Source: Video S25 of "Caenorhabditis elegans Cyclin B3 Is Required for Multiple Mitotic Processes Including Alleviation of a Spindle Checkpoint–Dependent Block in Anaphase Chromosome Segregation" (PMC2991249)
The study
The authors deplete CYB-3 from early C. elegans embryos by feeding the mothers bacteria that express double-stranded RNA (RNAi), film cell division, and test how CYB-3 relates to the spindle assembly checkpoint and to the motor protein dynein.

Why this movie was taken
It is a comparison condition for embryos depleted of both CYB-3 and MDF-1. Here only MDF-1, the worm Mad1 checkpoint protein, is targeted; the mdf-1 RNAi bacteria were mixed with control bacteria. A one-cell embryo of strain OD203 is filmed by spinning-disk confocal microscopy. Green is GFP::DHC-1, the tagged dynein heavy chain; red is mCherry::histone H2B, marking chromosomes. Single two-colour panel. The methods give 30 s between images and 1 µm optical sections for live imaging; no clock or scale bar is printed in the first or last frame. The file has 11 frames, played at 2.5 per second.

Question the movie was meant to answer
Where is the dynein heavy chain, relative to the chromosomes, over time in a dividing one-cell embryo depleted of MDF-1?

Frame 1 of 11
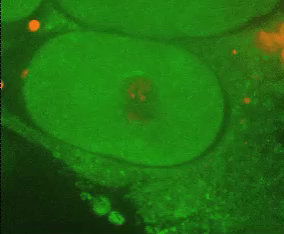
This is a one-cell *C. elegans* embryo preparing for its first mitosis. The maternal and paternal genomes arrive in separate pronuclei, which meet, centre, and mix their chromosomes on one spindle. Dynein, a minus-end-directed microtubule motor, normally helps bring the pronuclei together, hold centrosomes to nuclei, and position the spindle from the cortex. At kinetochores it contributes to microtubule capture and carries checkpoint proteins away. MDF-1 (Mad1) helps generate the signal that delays anaphase while kinetochores are unattached. The experiment asks where dynein goes when MDF-1 is depleted, as a baseline for removing CYB-3 as well.

The embryo appears to be in late prophase, near nuclear envelope breakdown. Histone H2B marks condensed chromosomes in two clusters within a central nuclear region, probably the two apposed pronuclei, stacked across the long axis as expected after centration and rotation. Dynein fills the cytoplasm but is depleted from this region, so the nuclear barrier is probably still at least partly intact. A faint dynein arc borders one side of it, perhaps on the nuclear envelope; no kinetochore enrichment is evident. A small histone-positive body at one end of the embryo is probably a polar body, which would make that end anterior.

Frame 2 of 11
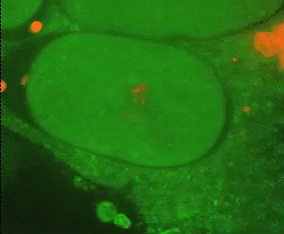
The embryo has passed into prometaphase: the nuclear barrier has become leaky, and cytoplasmic dynein is entering the region it was excluded from. Over one interval, about 30 s if the stated imaging rate applies, dynein there has risen from about three quarters of the cytoplasmic level to about 85%, and the deeply excluded area has shrunk. Equilibration is still incomplete, because the pronucleus with the brighter chromosomes remains a visible shadow. In *C. elegans*, some pore proteins and the lamina stay on envelope remnants until about anaphase (PMC10355831), so a partial barrier at this stage is expected.

The chromosomes have drawn closer together, and one parental set now shows rods lying across the embryo's long axis. That suits holocentric chromosomes, whose kinetochores run along their length and turn to face the two poles, so microtubule capture has probably begun. The second set remains separate and faint, perhaps partly out of focus.

Dynein can now reach the kinetochores, but none is enriched on the chromosomes. A short dynein arc still borders the brighter pronucleus, as before entry, and probably lies on the nuclear envelope. Nothing here yet tests the checkpoint.

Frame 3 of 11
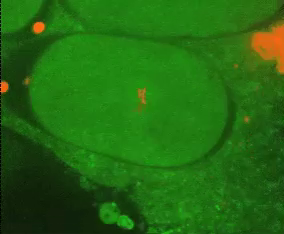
The two parental chromosome sets have come together on a shared spindle, and the embryo is now well into congression. The separate clusters have closed into one narrow, still ragged column lying across the embryo's long axis, with a fainter tail where the second set was. Microtubules from both poles are probably pulling and pushing the chromosomes toward the spindle equator, helped by kinetochores that run along each chromosome. Some of the closing may reflect a change of focal plane, but both sets are now aligned in the same column.

The last dark trace of the nuclear region has gone, and dynein has passed from exclusion to a faint accumulation: the haze around the column is about 7% brighter than the cytoplasm just outside it. In other worm embryos dynein likewise gathers in the nascent spindle region after envelope breakdown (PMC9273622). No distinct kinetochore lines or bright poles stand out from the cytoplasmic pool. The chromosomes have not separated, so losing MDF-1 has not visibly driven the embryo into anaphase before the sets gathered.

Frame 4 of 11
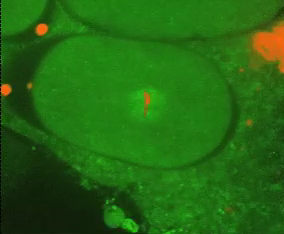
The embryo has reached metaphase or come close to it, and dynein is now concentrated on the spindle. Histone H2B has tightened from a ragged column into a thin, nearly straight plate, one half still thicker on its posterior face, so a few chromosomes may still be aligning. Holocentric kinetochores facing opposite poles would produce such a flat plate.

Dynein forms a rounded halo on both sides of the plate, brightest close to the chromosomes and fading toward the poles. The faint haze of the previous interval has grown to about 30% above the cytoplasm, the first obvious enrichment in the movie. The motor is probably binding spindle microtubules and kinetochores, but no separate kinetochore line can be resolved within the haze, and a better-centred focal plane could add to the contrast. Dynein therefore can accumulate around the chromosomes in this embryo treated to deplete MDF-1. The sister chromatids remain together, so the embryo has aligned its chromosomes without visibly entering anaphase early.

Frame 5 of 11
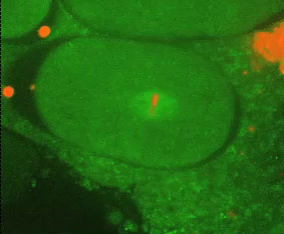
The embryo is still in metaphase, and dynein now reaches farther along the spindle while staying brightest beside the plate. Its rounded halo has lengthened by roughly 40% along the anterior-posterior axis without widening, becoming a lens that tapers toward both poles, and its peak has risen to about 1.4 times the cytoplasm. This shape suggests that the motor is loading onto spindle microtubules as the spindle matures, and probably moving along them toward their minus ends. Kinetochore dynein could contribute near the chromosomes, but no separate lines flank the plate.

Histone H2B remains a single bar, with one half fainter, probably because that part lies out of focus. The plate has turned by roughly ten degrees and now lies nearly square across the long axis, so the spindle has probably swung into line with the embryo. The sister chromatids have not visibly separated, so this embryo holds metaphase for at least another interval.

Allowing for a drift of the whole embryo, the plate has moved posteriorly by about 3% of the embryo's length. In normal zygotes, cortical dynein pulls harder on the posterior aster. That process may be starting here, although no cortical dynein enrichment is visible and the shift is small.

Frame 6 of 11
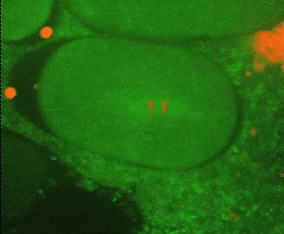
The embryo has entered anaphase: within one interval the single plate has split into two parallel histone bars facing opposite poles. The anaphase-promoting complex has presumably triggered securin destruction, freeing separase to cut cohesin. The sister sets are a few micrometres apart, with no visible chromatin bridge or laggard between them. Their midpoint has barely shifted along the axis beyond the embryo's drift, so the separation is roughly symmetric so far.

Dynein's bright lens has become a weaker, longer band along the spindle, about a quarter above the cytoplasm and nearly as strong between the sister sets as poleward of them. Measured against the cytoplasm, the peak has fallen but the band is almost half as long again, so bleaching does not explain the change. As cyclin-dependent kinase activity falls, the motor is probably leaving kinetochores and spreading along the elongating spindle, though a focus change could contribute, since histone is dimmer too. No cortical enrichment is visible.

In this embryo treated to deplete MDF-1, the chromosomes aligned before separating cleanly. That fits other work showing that loss of checkpoint components does not cause precocious anaphase in worm embryos (PMC3411242).

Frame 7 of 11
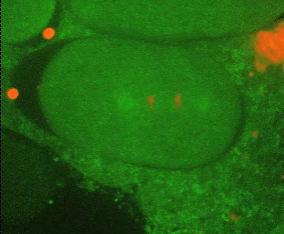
The embryo is in mid-anaphase, and its spindle is elongating off-centre. The gap between the sister sets has roughly doubled in one interval. After allowing for embryo drift, the posterior set has travelled far more than the anterior one, shifting the segregating chromosomes posteriorly. This fits anaphase B in normal zygotes, where cortical dynein, recruited by GPR-1/2 and LIN-5, pulls harder on the posterior aster. Both sets have also shifted sideways together, perhaps from spindle rocking. No cortical dynein enrichment is visible, but a small force-generating pool could be lost in the cytoplasmic signal.

Dynein now forms a diffuse patch poleward of each set, probably at the centrosomes and surrounding microtubule minus ends. The spindle haze has therefore resolved toward the poles, with little dynein left around the chromosomes. Minus-end-directed transport or fresh recruitment could explain this, though better pole focus may contribute. No chromatin bridge or laggard is visible, so segregation still looks clean after MDF-1 RNAi.

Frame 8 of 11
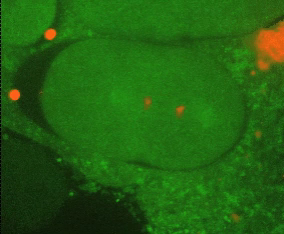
The embryo is in late anaphase, and its spindle is both lengthening and swinging. In the previous frame the line through the sister sets lay roughly ten degrees off the embryo's long axis; it has now swung across to within a few degrees of it. The two polar dynein patches moved sideways in opposite directions, the posterior one farther. This fits the anaphase rocking of normal zygotes, where cortical dynein pulls on astral microtubules from alternating sides; one interval cannot show a full oscillation, and no cortical enrichment is visible.

The gap between the sets has widened by roughly a quarter, more slowly than before. After allowing for drift, the anterior set accounts for most of the movement along the axis. The dynein patches have moved apart about twice as far as the sets, so pole separation (anaphase B) is doing the work and the chromatids, mainly the anterior set, seem to lag slightly behind their poles. Their diffuse edges make that lag uncertain, but in other zygotes chromatids also fall back from the poles in late anaphase (PMC12621997).

Both polar dynein patches are fainter, the anterior one more, and the posterior patch is broader, perhaps as the centrosomes spread or leave focus. The histone sets are more compact, probably from condensation or a changed viewing angle, with no visible bridge and no clear furrow.

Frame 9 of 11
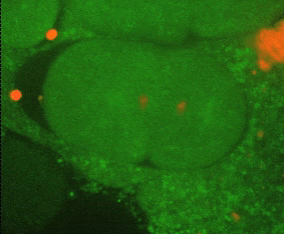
The embryo has begun cytokinesis while its spindle finishes elongating. On one flank the cortex now folds inward as a sharp notch, where only a shallow gap lay before; that gap was probably the furrow's start. The opposite flank is at most slightly indented, so ingression is lopsided, as is common in normal zygotes. Midzone and astral microtubule signals probably direct RhoA to assemble the contractile actomyosin here: measured along the long axis, the notch lies almost level with the midpoint between the chromatid sets, only about 2% of the embryo's length anterior to it.

The gap between the sets grew by only about 15%, nearly all through anterior movement. Their axis swung back by about six degrees, reversing the previous swing but staying within a few degrees of the long axis. That reversal strengthens the case for spindle rocking.

The posterior dynein patch has changed from rounded to a faint band across the axis. Cortical pulling probably flattens the ageing centrosome; in other zygotes these forces deform the centrosome scaffold as the cell exits mitosis (PMC7147112). The anterior patch remains diffuse. Histone is dimmer and more spread, from early decondensation or defocus, and no dynein is visibly enriched on the chromosomes.

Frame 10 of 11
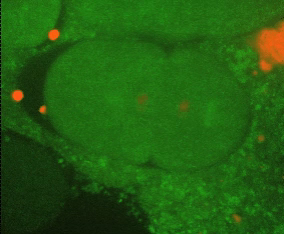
Cytokinesis has become two-sided: the cortex now folds inward on the second flank as well, while the first notch has barely deepened. The contractile ring is therefore probably closing around the whole circumference. The two notches face each other almost directly across the embryo's long axis, close to the midpoint between the chromatid sets, and the line joining them is nearly perpendicular to the spindle. Because the spindle now lies within a few degrees of the long axis, this placement cannot separate spindle-directed furrowing from an effect of cell shape.

Spindle elongation is nearly over. The sets separated by about 10% more, mostly through anterior movement, and the direction of their axis hardly changed, so rocking has subsided. Histone is fainter and more diffuse in both, which fits decondensation in telophase, though defocus remains possible.

Dynein persists as a flattened band at the posterior centrosome and a weaker anterior haze, with none visibly enriched on chromatin. The anterior polar body has brightened and shifted along the cell surface, perhaps carried by cortical rotation or simply moving into focus.

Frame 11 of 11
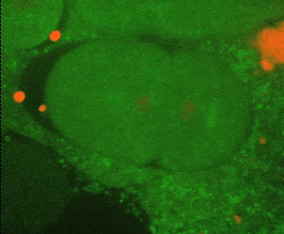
The embryo is in telophase, and its daughter nuclei are probably starting to reform. Each histone-marked set has changed from a small clump into a larger, fainter, rounder disc. Because both sets swelled as they dimmed, this strengthens the case for decondensation, though defocus could still add to it. Dynein is now about 5% (anterior) and 9% (posterior) lower over the discs than just around them, so the chromatin or a new envelope may be starting to exclude it. The dip is too shallow to confirm sealed, import-competent envelopes.

The sets moved nearly 10% farther apart, this time mainly through posterior movement of the posterior set. That set came closer to its dynein band, which barely moved along the axis, so late separation here is not simply pole separation. The band remains flattened at the posterior centrosome; the anterior haze is very weak, and no dynein outlines chromatin.

The furrow has not visibly deepened, and the movie ends before cytokinesis finishes. In this embryo treated to deplete MDF-1, dynein entered the nuclear region, concentrated around aligned chromosomes, then shifted poleward as they separated cleanly. The images do not resolve individual kinetochores.

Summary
Times assume the stated 30 s interval; no clock is visible. This embryo, treated to deplete MDF-1, completes chromosome segregation while dynein, a minus-end-directed motor, redistributes around the spindle. At 0 s, condensed chromosomes lie in a central nuclear region that excludes much of the dynein. By 30 s the nuclear barrier is leaky and dynein is entering, though the region is not yet level with the cytoplasm. The parental sets share one column by 60 s, when a faint dynein haze appears, and form a plate by 90 s, probably through microtubule attachment along holocentric kinetochores. Dynein concentrates around the plate, then extends along the spindle at 120 s.

By 150 s the sister sets have separated, presumably after separase activation, and dynein has become a weaker, longer band along the spindle. From 180 s it marks polar regions, probably centrosomes. The spindle elongates, shifts posteriorly and swings across the embryo's long axis and part of the way back, as expected from cortical pulling, although no cortical dynein is visible. One furrow is clear by 240 s and a second, opposite it, by 270 s. At 300 s both chromatin sets look larger and fainter, probably decondensing, and cytokinesis is incomplete.

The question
The movie answers this at the scale of the spindle. Dynein is largely outside the nuclear region in frame 1, partly equilibrated in frame 2, about 7% enriched around the chromosomes in frame 3, and clearly accumulated on both sides of the metaphase plate in frame 4 (about 30% above cytoplasm). It peaks and lengthens along the spindle in frame 5, spreads evenly along the spindle, including between the separating sets, in frame 6, and lies poleward of them from frame 7. In frames 9–11 the posterior pool is a transverse band, with no enrichment on chromatin and a slight dip over it by the end. The authors' control RNAi embryo (Videos S20 and S21) shows the same order, with similar dynein levels frame by frame when the two are aligned at anaphase. Kinetochore dynein cannot be separated from spindle dynein. With one embryo per condition and no measure of depletion, the match suggests, but cannot prove, that MDF-1 loss leaves this pattern intact.

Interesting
1. The start of dynein entry to anaphase takes 90–150 s, matching both the control movie and published wild-type timing from envelope breakdown (132 s; PMC3411242). The same study found *mdf-1* null zygotes slower (201 s). Incomplete depletion, a different landmark or temperature could explain why no delay appears here. Confidence is moderate that mitosis is not shortened, low for the cause. Faster imaging of matched control, RNAi and mutant embryos would test it.

2. Between frames 9 and 11 the posterior chromatin comes roughly 15% closer to its dynein band, which barely moves along the axis. Late chromosome-to-pole movement or centrosome flattening could contribute; zygotes do show chromosome movement relative to the poles, but it was described as anti-poleward in late anaphase, at 50–100 s (PMC12621997). Confidence is moderate for the shorter spacing and low for its cause. Three-dimensional tracking with a centriole marker would separate these possibilities.

3. The probable polar body shifts along the anterior surface by about 8% of the embryo's length, mostly between frames 8 and 10 as the furrow forms, after staying nearly still from frame 2. It had almost vanished and then brightened several-fold, so a change of focus, or a second body coming into view, could mimic travel. Actomyosin-driven cortical rotation, known in other zygotes, is the alternative. Confidence is low to moderate for the movement and low for the cause. Imaging cortical myosin in three dimensions and perturbing RhoA would test it.

